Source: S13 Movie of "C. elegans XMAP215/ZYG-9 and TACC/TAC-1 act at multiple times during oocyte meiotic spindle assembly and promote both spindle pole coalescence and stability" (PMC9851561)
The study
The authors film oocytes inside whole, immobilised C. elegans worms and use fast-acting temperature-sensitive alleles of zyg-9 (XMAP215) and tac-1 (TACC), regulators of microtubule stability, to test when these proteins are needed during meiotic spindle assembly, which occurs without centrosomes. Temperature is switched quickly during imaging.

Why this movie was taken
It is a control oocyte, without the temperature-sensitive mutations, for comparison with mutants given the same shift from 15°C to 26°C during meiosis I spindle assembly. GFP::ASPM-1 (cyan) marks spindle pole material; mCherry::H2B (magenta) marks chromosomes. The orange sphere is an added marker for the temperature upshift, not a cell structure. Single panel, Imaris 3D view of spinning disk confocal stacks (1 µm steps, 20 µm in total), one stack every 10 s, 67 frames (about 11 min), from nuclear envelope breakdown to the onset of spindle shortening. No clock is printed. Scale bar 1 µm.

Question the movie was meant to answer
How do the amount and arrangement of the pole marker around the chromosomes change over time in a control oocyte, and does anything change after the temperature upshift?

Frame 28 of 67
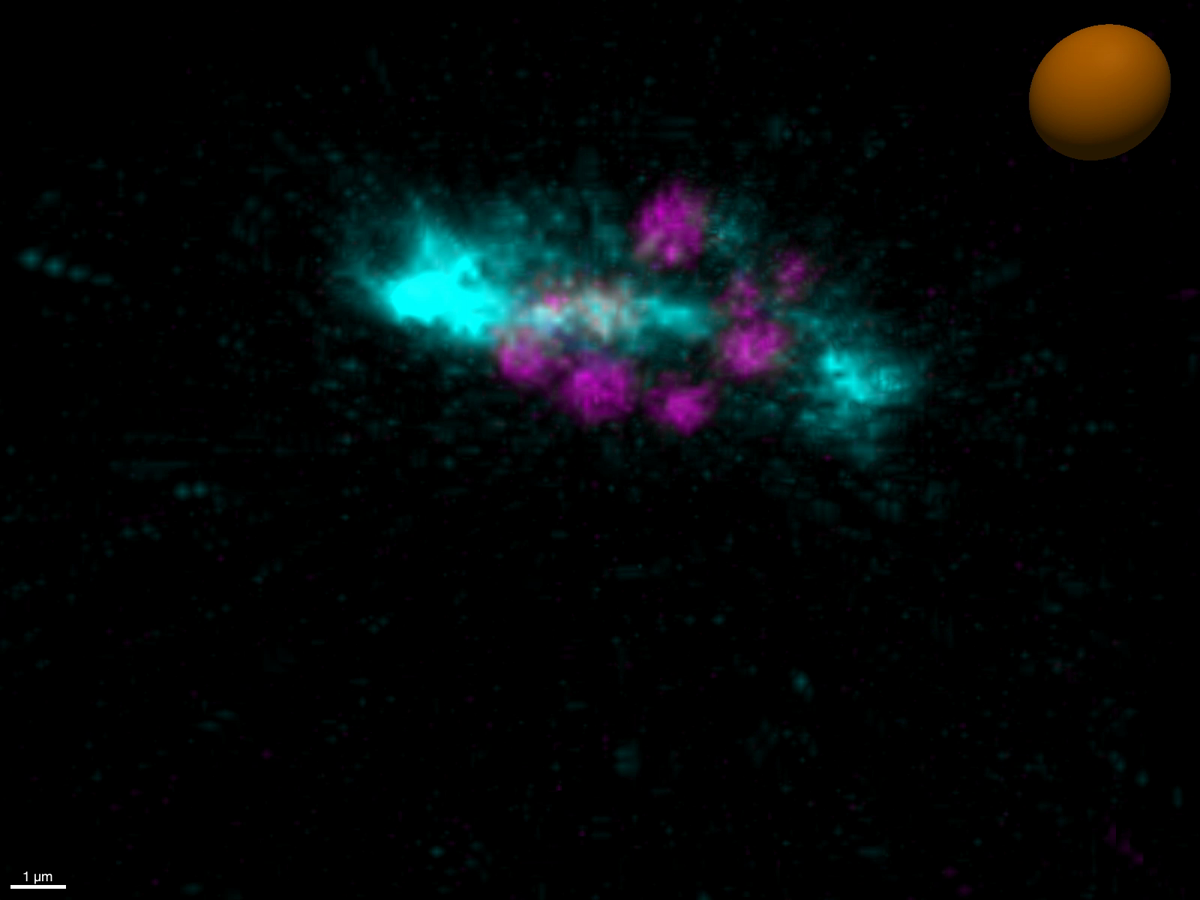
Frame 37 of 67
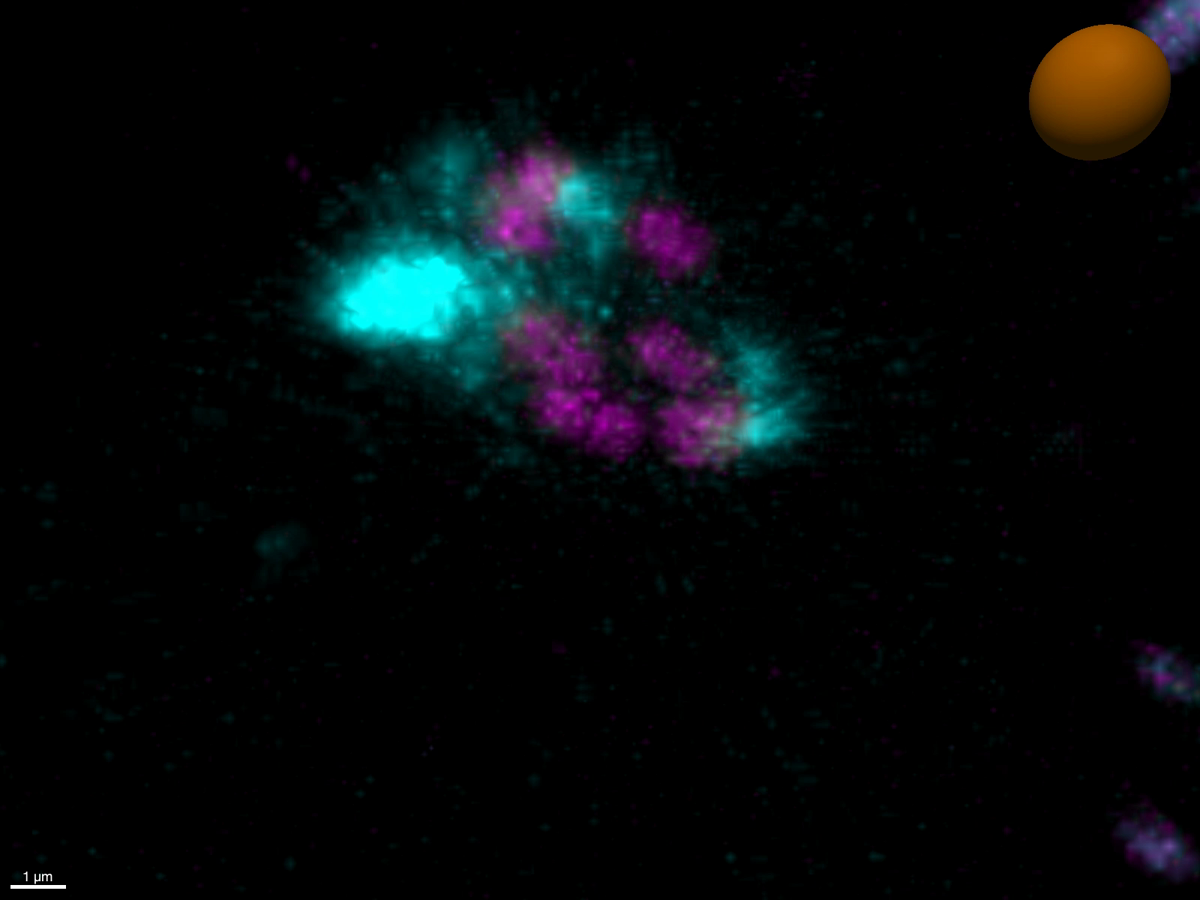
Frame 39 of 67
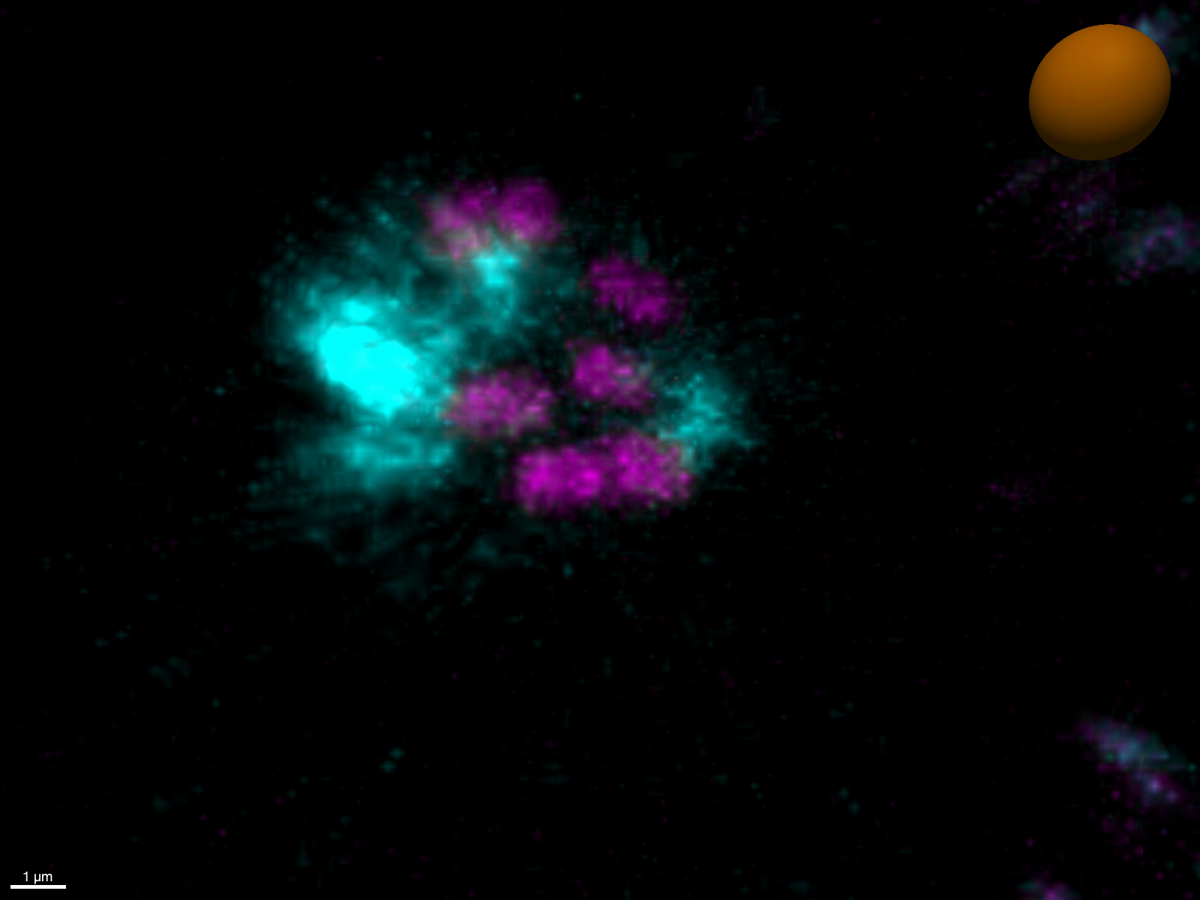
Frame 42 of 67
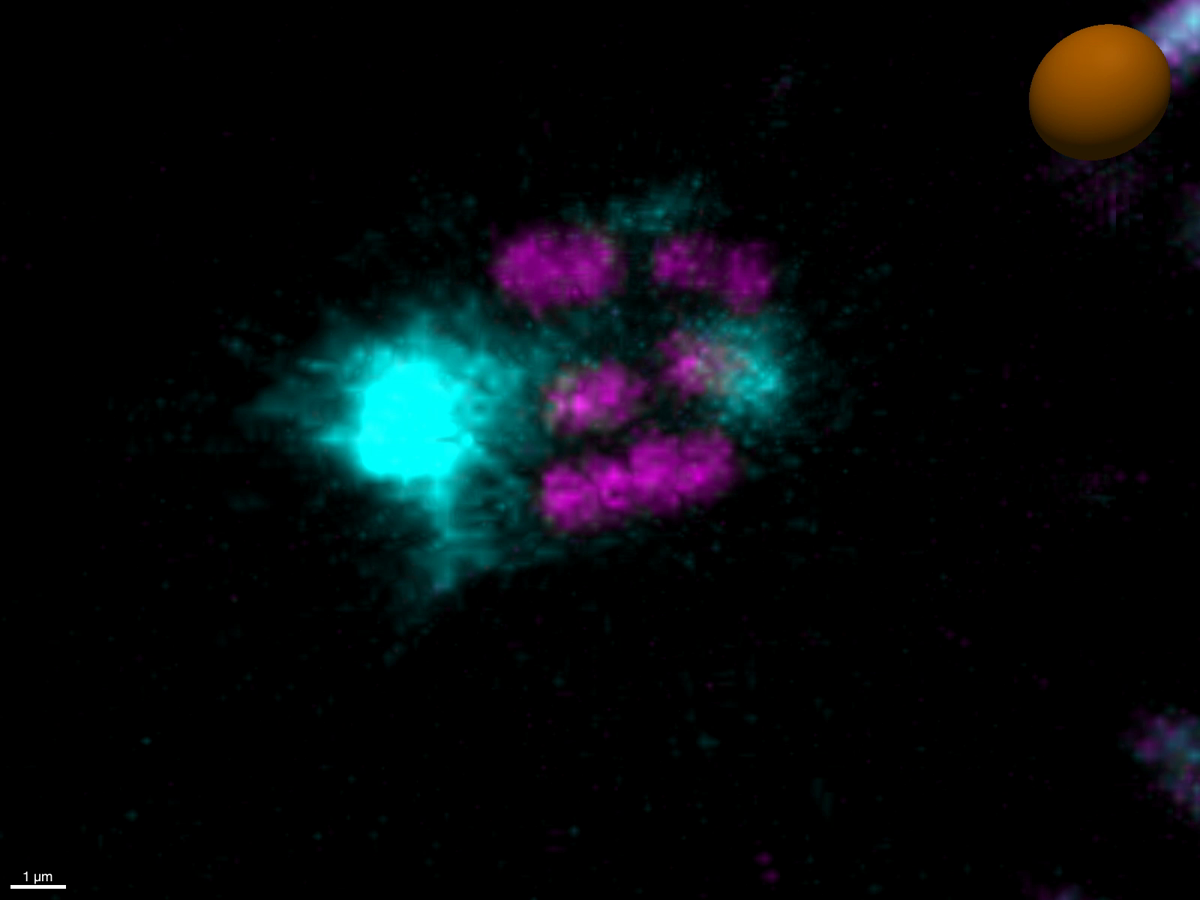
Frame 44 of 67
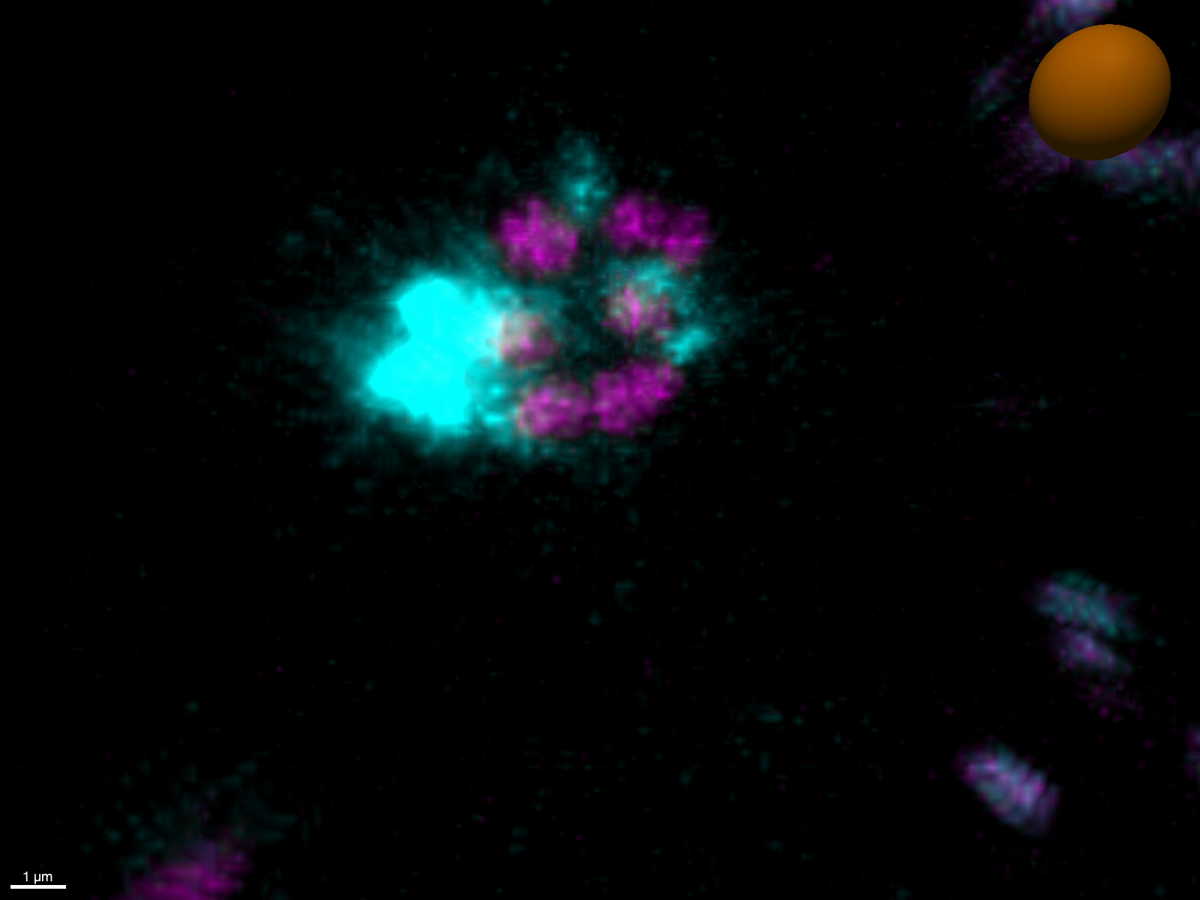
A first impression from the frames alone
One pole dominates for most of assembly and the weaker one catches up only at the end. Seen: from about frame 28 one pole holds most of the bright ASPM-1. The opposite pole is faint and often split (frames 36-46), becomes a single focus by about frame 57, grows through frames 61-65, and matches its partner by frame 67. The late equalisation comes from growth of the weak pole plus narrowing of the large one. Inference: early poles may compete for minus ends or ASPM-1, and a later step may balance them, by new recruitment or by bivalents aligning and sharing bundles between both ends. The background predicts two poles but not this long imbalance. Display saturation, depth and spindle tilt limit how well its size can be judged.

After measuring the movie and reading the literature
One spindle pole leads, the other catches up
In one filmed control worm egg, one end of the forming spindle carried several times more pole protein than the other for over five minutes, and the two ends became nearly, but not fully, equal only just before the spindle shortened; a second control egg did not show this lasting difference.

Two limits come first. The one other control ASPM-1 movie, S16, does not show a lasting imbalance, and the tests that would identify a cause, raw 3D sums across many controls and photoconversion, cannot be run on these files.

The worm oocyte builds its meiotic spindle without centrosomes: small foci of the pole protein ASPM-1 merge until two poles remain. The first reader saw that one pole dominates for most of assembly. In this oocyte that is correct. The dominant pole carries 1.4 times the weaker at frame 25, about 4 times in frames 28-38, 7 times in 39-47, 3.4 times in 48-59, 2.6 times in 60-65 and 1.35 times at the end. The ratio exceeds 1.5 in 31 of 31 sampled frames from 28 to 65 in 16 of 18 measurement settings, and in 28 and 30 of 31 in the others; its exact size depends on threshold.

S25 Movie, the same oocyte with Imaris Spots grown from the image stack, agrees: Spot diameters differ about 1.5-1.7 fold, roughly 3-5 fold in volume, then 1.33 fold (2.4 fold in volume) at frames 66-67. The imbalance is therefore not just clipping, but the final match is one of brightness more than of size. The weak pole is split only intermittently.

Depth cannot explain all of it, since chromosomes on both sides are similarly bright (109 v 99, then 107 v 118). It may explain part: the weak pole's sharpest rise, frames 46-50, coincides with fast movement, and dominant-side chromosomes are brighter at 48-50.

S16 shows only a passing bias in frames 30-42, then reversal and balance. Control stills include unequal and balanced spindles, judged by eye on saturated panels. The difference is therefore variable, and no rule is claimed.

Competition followed by balancing is untested. Both poles gain signal from frames 48-59 to 60-65, and the late fall of the dominant pole can come from narrowing of a clipped region. Uneven merging, with later growth of the lagging pole, is sufficient and fits the coalescence already described, but it too is inferred.

The paper pictures this oocyte in S7A, where the inequality and later similarity are visible; the legend's pointer to S5A leads to a tubulin figure. Its plots pool foci, and I found no comment on pole differences. What remains new is a per-pole time course in one oocyte: a real but modest example of a known process.

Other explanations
1. Depth, tilt or movement produces the whole imbalance: about 10%. Against: chromosomes on the two sides have median red 109 v 99 in frames 25-47 and 107 v 118 in 48-60, while ASPM-1 differs 3-7 fold. For a partial effect: dominant-side chromosomes are brighter at 48-50 (149-160 v 116-122) and the weak pole jumps then. The chromosomes sit between the poles, so this control is incomplete.

2. Display saturation exaggerates the late catch-up: about 60% as a contributor. The dominant pole is clipped (8,809 saturated pixels v 6,234 at frame 67) and Spot volumes still differ about 2.4 fold.

3. Competition for limited ASPM-1 or minus ends, then active balancing: about 10%. For: the dominant sum falls while the weak rises over 65-67. Against: from 48-59 to 60-65 both rise (548 to 640, 160 to 249), and narrowing of a clipped pole can give the fall. Untested.

4. Upshift causes the bias: about 10%. For: it appears within about 100 s of upshift, and S16, a downshift, lacks a lasting bias. Against: some unshifted 15°C controls look unequal, and the paper reports that control upshifts had no effect on coalescence or bipolarity, 7/7 oocytes.

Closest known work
Nearest: PMC9851561 (source, opened) describes ASPM-1 foci coalescing into two poles and pooled foci growth after upshift, and pictures this oocyte.
PMC7328010 (Chuang 2020, opened at keywords): in controls, multiple small ASPM-1 foci coalesce into two poles by metaphase. Same process; no statement on unequal poles found.
What is left as new: only the per-pole time course in one oocyte.
PMC9757581 (opened at keywords): ZYG-9 removal splits poles; nothing on unequal control poles found. PMC8963883 (opened at keywords): dynein, KLP-18 and bipolarity; nothing on unequal control poles found.
PMC5614648, PMC11398696 and PMC11749342: search openings only.

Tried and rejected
K-means splitting of the signal put both clusters in one pole or on noise in many frames and was discarded; seeded splitting replaced it and was varied over 18 settings. Sphere sizes from partial masks were replaced by circle fits, checked by eye against enlarged frames. Depth as the sole cause was rejected with the chromosome control. Literature searches returned no title or opening reporting unequal worm oocyte poles.

